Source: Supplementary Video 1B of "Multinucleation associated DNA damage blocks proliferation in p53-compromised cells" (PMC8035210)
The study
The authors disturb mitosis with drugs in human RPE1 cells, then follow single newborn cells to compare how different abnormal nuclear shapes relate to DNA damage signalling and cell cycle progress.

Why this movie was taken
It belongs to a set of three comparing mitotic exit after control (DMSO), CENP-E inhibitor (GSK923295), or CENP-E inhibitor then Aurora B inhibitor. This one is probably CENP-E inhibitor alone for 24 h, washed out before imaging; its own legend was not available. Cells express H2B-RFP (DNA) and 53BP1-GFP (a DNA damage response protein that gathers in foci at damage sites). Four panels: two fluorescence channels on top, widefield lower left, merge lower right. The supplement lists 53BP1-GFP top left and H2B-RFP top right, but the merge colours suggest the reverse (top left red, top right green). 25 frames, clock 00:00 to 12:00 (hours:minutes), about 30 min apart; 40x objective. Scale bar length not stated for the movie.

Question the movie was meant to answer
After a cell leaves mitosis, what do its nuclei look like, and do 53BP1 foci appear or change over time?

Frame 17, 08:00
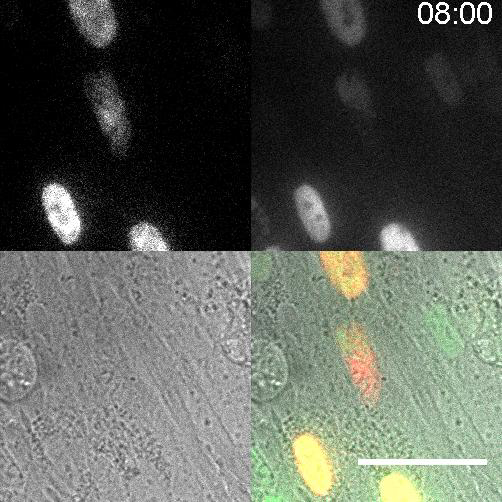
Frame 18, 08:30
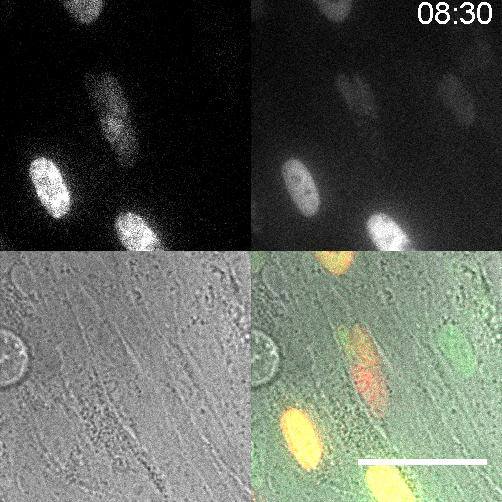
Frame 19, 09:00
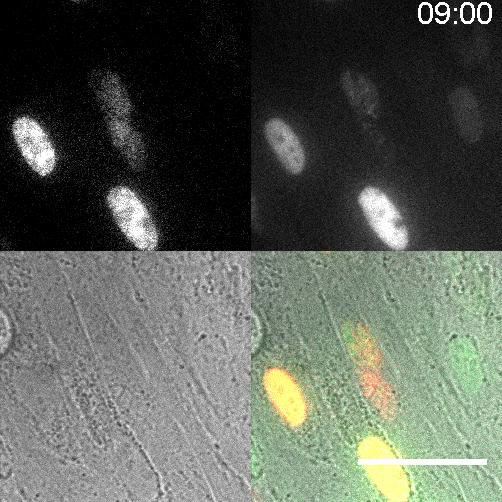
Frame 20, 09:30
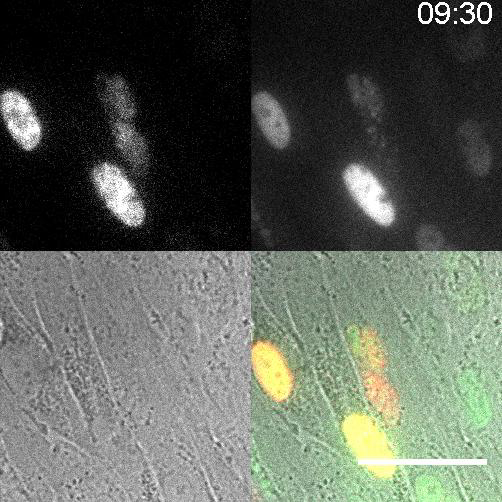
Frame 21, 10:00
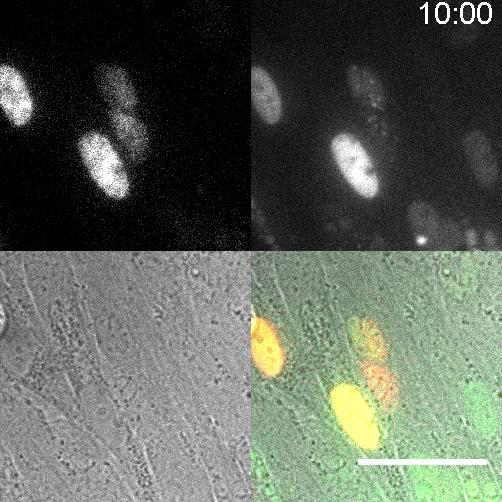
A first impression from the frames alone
Small 53BP1 foci appear and multiply about nine hours into the movie, not at mitotic exit. Seen: diffuse 53BP1 is readable in the upper nucleus from about 06:00 and clear at 08:00-08:30 without specks. One speck stands out at 09:00, several at 09:30, and many bright points by 11:00-12:00. They recur from frame to frame and move with the chromatin. Established: inherited lesions usually gather 53BP1 bodies at the start of G1. Inference: damage arising during interphase (S-phase entry, nuclear strain or envelope leakage), or slow growth of very small older lesions, fits better than damage simply carried through mitosis. The low reporter level before 06:00 and possible focus changes limit how firmly the onset can be timed.

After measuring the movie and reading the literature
DNA damage spots appear hours after failed division
In one human cell that left a disturbed division with a split nucleus, spots of a DNA damage protein become visible about eight and a half to nine hours into the movie and multiply until the end, as the paper's own movie legend and Figure 2 already state.

The observation is real in the one cell followed, and it is what the movie was published to show. No marker in this movie tests the cause.

A CENP-E-inhibited RPE1 cell leaves mitosis without clean division and forms a two-lobed nucleus. Its 53BP1 reporter is almost absent at first, becomes readable in the upper lobe near 06:00, and later breaks into spots. Inside the H2B outline I count none from 02:00 to 06:30, one marginal spot at 07:00 and 07:30, six to eight weak ones at 08:00-08:30, eight at 09:00 and fifteen at 12:00; the background ring gives none. The 08:00 hits do not persist, 4 of 6 from 08:30 do, and from 09:00 most recur well above random. Firm onset is therefore 08:30-09:00. The brightest spot rises from 1.1 to 3.4 times the nucleoplasm between 09:30 and 12:00, although it was 1.69 at 09:00. H2B texture is steady, which argues against refocusing.

How long foci were absent is less secure. Of injected foci with the final relative contrast, only 2.5-8.5% would be detected at 05:30-06:00, against 96% at 08:00. The movie says little about early G1.

By eye, multinucleate cells in Video 1C gain foci near 08:30, but the followed cell could not be traced with certainty, and some cells of unknown history carry foci much earlier. DMSO followed nuclei show none.

The legend for this video gives first foci at 08:30 and increasing numbers. Figure 2a shows the same cell, and Figure 2c-e and Supplementary Figure 5 plot prevalence, timing and number. The text calls it delayed damage signalling, 2-11 hours after exit.

The first reader's mechanism is partly supported. Slow build-up on older lesions fits the early gammaH2AX, but that rests on 13 fixed multinucleate cells from another experiment. S-phase entry fits poorly, since 114 multinucleate cells in the paper formed no PCNA foci for 14 hours, unlike tetraploid RPE1 cells damaged in their first S phase (PMC8986533). Strain at the lobe junction predicts clustering there; the measurement shows none (p 0.12-0.94).

Inference, at about even odds: late 53BP1 gathering on older lesions, with a dim reporter sharpening the apparent onset. Nothing new remains beyond that detection caution.

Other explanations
Main-cause likelihoods, with the best explanation at 0.5.
1) Apparent delay only: foci present earlier but below detection because reporter is dim. For: 0-8.5% injected foci found at 05:30-06:00. Against: 96% of 12:00-contrast foci would be found at 08:00, and spots then brighten relative to nucleoplasm. 0.2.
2) New breaks in interphase without replication (strain, envelope leakage). For: number rises. Against: spots are not closer to the lobe junction than chance; no marker. 0.2.
3) S-phase damage. For: tetraploid RPE1 cells are damaged in their first S phase (PMC8986533). Against: 114 multinucleate cells in the source paper formed no PCNA foci for at least 14 h. This cell itself has no PCNA marker. 0.05.
4) Focus, display or overlap artefact. Against: persistence above random from 08:30, ring 0, steady H2B texture. Granular bright objects enter the lower right from 10:00 but stay separate. 0.05.

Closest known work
PMC8035210 (source, opened): same cell, onset and conclusion; nothing is left as new. PMC8986533 (opened, passages only): tetraploid RPE1, including by mitotic slippage, gains gammaH2AX and 53BP1 foci in first interphase; differs in low G1 damage and dependence on S phase. PMC6751209 (abstract only): 53BP1 kept off damage in mitosis and recruited in G1; abstract describes no multinucleate delay.

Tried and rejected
Junction clustering: looked real by eye, not supported by measurement. Counting 08:00 as onset: rejected, hits do not persist. First segmentation took in bright neighbours, redone. In a check the 53BP1 maximum, ring and texture columns were corrupted and recomputed in a check. Refocusing as the cause: not supported by H2B texture. DMSO control used a different measure (relative contrast): followed nuclei 0.20-0.47, all nuclei, including foci-bearing neighbours, 0.37-1.25; in frames 1-3 (0.37-0.55) it barely separates them, from frame 4 (0.69-1.25) it does. Video 1C: not auto-counted; its H2B is so dim that the followed cell could not be tracked from mitosis with certainty. Some 1C cells have foci early (from about 01:30-05:30), but their mitotic history is unknown.

